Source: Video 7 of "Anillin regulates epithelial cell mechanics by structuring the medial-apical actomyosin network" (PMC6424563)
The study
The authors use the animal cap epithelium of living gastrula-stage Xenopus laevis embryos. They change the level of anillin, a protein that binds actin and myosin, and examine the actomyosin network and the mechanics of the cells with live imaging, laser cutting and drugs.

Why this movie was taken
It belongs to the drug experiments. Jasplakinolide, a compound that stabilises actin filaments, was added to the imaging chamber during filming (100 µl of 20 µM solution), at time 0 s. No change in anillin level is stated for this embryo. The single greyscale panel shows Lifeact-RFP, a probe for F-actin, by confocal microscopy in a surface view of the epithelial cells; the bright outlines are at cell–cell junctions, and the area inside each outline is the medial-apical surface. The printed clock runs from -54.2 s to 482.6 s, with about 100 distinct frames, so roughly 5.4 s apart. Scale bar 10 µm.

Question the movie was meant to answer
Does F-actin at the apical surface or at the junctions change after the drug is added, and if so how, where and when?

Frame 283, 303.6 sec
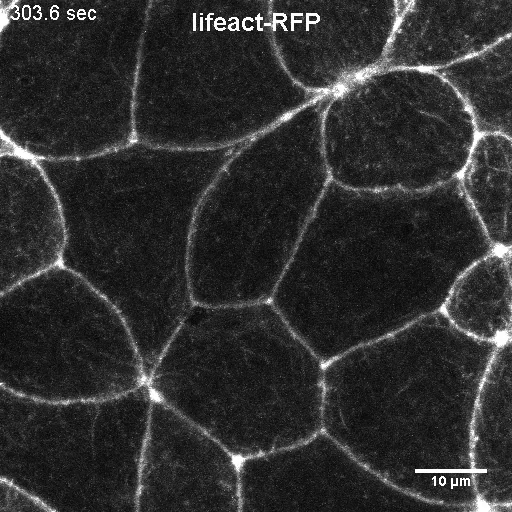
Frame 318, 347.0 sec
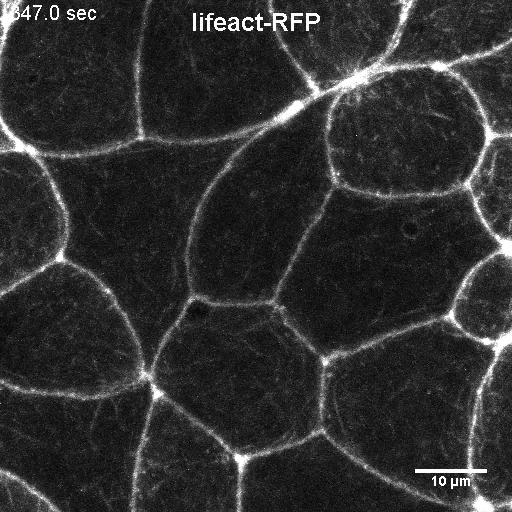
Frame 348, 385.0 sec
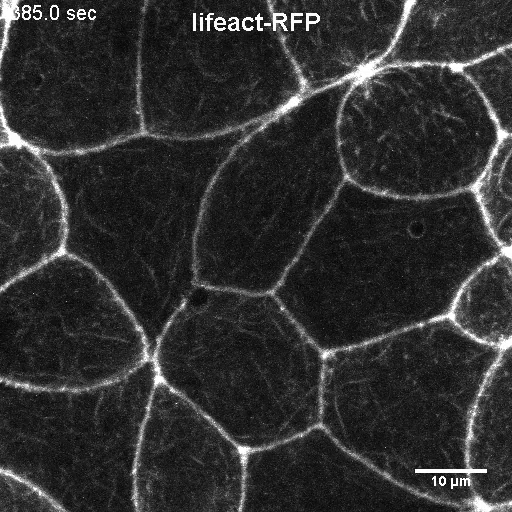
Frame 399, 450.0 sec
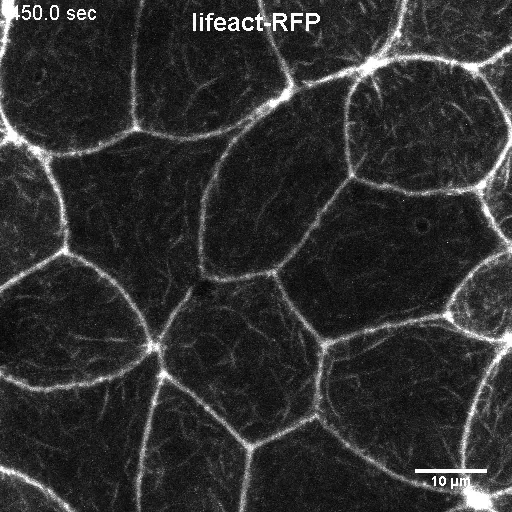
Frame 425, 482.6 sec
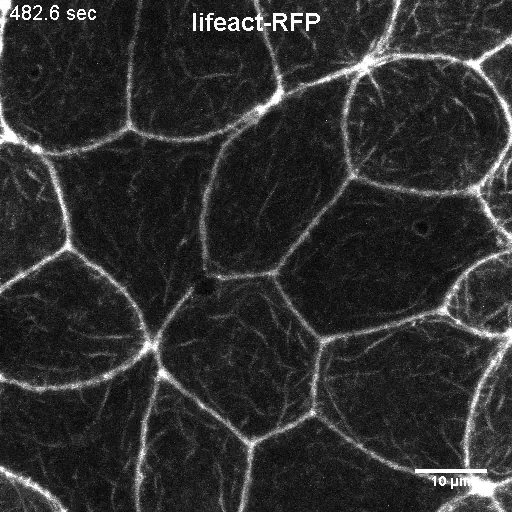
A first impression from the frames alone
An F-actin rim builds around a compartment that was present before the drug and then stays. Seen: a small F-actin-poor spot lies in the right cell from the first frame with no clear rim. From about 304-325 s a Lifeact ring roughly 2-2.5 µm across forms around it, is distinct by 342-347 s, and remains to the end. A similar ringed dark spot becomes clear in the upper-left corner cell late in the movie. The notes do not mention either. Known: actin coats assemble on large secretory compartments in other systems, including Xenopus egg cortical granules, and are normally transient. Inference: jasplakinolide may nucleate or trap actin on a vacuole, secretory or endocytic compartment, so a coat that should turn over becomes a stable shell. A compartment rising to the cortex and displacing filaments into a rim would look similar.

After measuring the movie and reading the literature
Actin rings form around old spots after drug
In one frog embryo given an actin-stabilising drug, actin rings appeared around two small dark spots that were already there, but similar rings also occur without the drug, so the drug's role is untested.

What would decide the cause is missing: there is no vehicle movie of the drug addition, no depth series and no compartment marker. What follows is two spots in one embryo.

In the surface epithelium of a gastrula-stage frog embryo, small round areas lacking F-actin lie in the apical cortex. Three were followed. Two, in the right and upper-left cells, have no visible rim at the start, and both acquire one after jasplakinolide. The third, in the central cell, was already rimmed before the drug and gained nothing in the next 38 s.

In the right cell the Lifeact signal just outside the dark core is 10% below its surroundings before the drug and weakly above them from 60 to 300 s. It then climbs to +25% at 300-320 s and +54% at the end, with a dip at 405-430 s. From 320 s, 29 of 30 frames exceed the control limit, against 0 of 22 up to 60 s. The ring is about 2.3 µm across; its core keeps its grey level and does not grow. In the upper-left cell the rim appears at 270-300 s (+23%) and reaches +54%, earlier than the first reader thought. The observation is real, and matched dark points rule out noise and selection.

The cause is less secure. Fine filaments increase across the apical field over the same period, which suits a general drug effect on the cortex. But the coupling is loose: filaments begin to rise by 100-200 s, and one rim dips while they still increase. Rims also occur without this drug. In Video 6, before ATP, one measured hole stays ringed for about 120 s, and one anillin-knockdown cell in Video 4 has a ring; most spots in Video 3 look weakly rimmed or bare. 'A transient coat made permanent' is therefore not shown. I put a drug-caused gain at about 50%, an ordinary coat at 25% and a change in depth at 20%. Whether actin assembles on the membrane or filaments bend round it is untested; tangential tails suggest bending contributes. Video 8 cannot help, because its medial surface is black.

The passages read report only short medial bundles, yet Figure 7D shows both rings without comment. Its legend (1 h, Lifeact-GFP) disagrees with the movie (483 s, Lifeact-RFP).

Actin coats on large compartments are well known, including Xenopus cortical granules, and jasplakinolide slows contraction of coats on lung granules. What remains new is the timing and measurement of two rings: a modest new case of a known kind.

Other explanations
1) Ordinary drug-independent coat that happened to form in this window (about 0.25). For: central spot rimmed before drug; in Video 6 control before ATP, 1 measured hole stays ringed over 9 distinct exposures, about -150 to -30 s (rim peak 178-209 against background 124-163, with a bright patch merging in later frames); 1 anillin-knockdown cell in Video 4 has a ring with tails. Against: two spots gain rims within about 50 s of each other.
2) Depth or focus shift bringing an existing rim into view (about 0.2). For: single plane; field drifts; neighbours divide near 49 s and 260 s, just before the rims; hole is faint around 260-277 s. Against: core level and apparent radius similar before and after, and the rims strengthen over the next 150-200 s. Not excluded.
3) Noise, dark-point selection, bleaching or scaling (<0.03): rejected by matched controls and raw grey values.
4) Coat on a fused secretory granule held open by the drug: a specific form of the best reading or of rival 1 (about 0.05); coats in other cells follow fusion within seconds and jasplakinolide slows coat contraction, but no fusion or cargo marker exists here.

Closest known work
Nearest: PMC6424563 (source, opened), Figure 7D shows both rings without comment; left as new are only the timing, size and matched-control measurement. PMC4359923 (opened at the jasplakinolide passage): 1 µM jasplakinolide reduced contraction of actin coats on fused lamellar bodies in alveolar type II cells; same drug and coats on compartments, but the coats were made by fusion and the passage concerns contraction, not gain. PMC7348895 (review, opened at passages): actin coats on Xenopus egg/oocyte cortical granules; different cell, no drug. PMC3388092 (opened at passages): Lifeact coats on pancreatic granules need new polymerisation and follow fusion. PMC5483015 (abstract only): actin shell round a basal compartment in cells. PMC8654373 (abstract only): more F-actin round endosomes without capping protein.

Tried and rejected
Inner rim window of 5-8 px mixes hole edge with rim; replaced by 7-10 px after seeing the radial profile, so window choice is post hoc, and both are reported. First ridge script failed on a library argument. Dark-point selection bias tested with same-rule minima: does not explain the rims. Hole growth: none. Video 8 jasplakinolide at gain 6: no medial signal, uninformative. A further faint dark spot in the upper-left cell just after addition was not followed. Video 3 rims judged only by eye. Searches found no direct match for jasplakinolide rings in this tissue. Videos 1, 2, 5 not opened (E-cadherin/anillin or whole embryo).

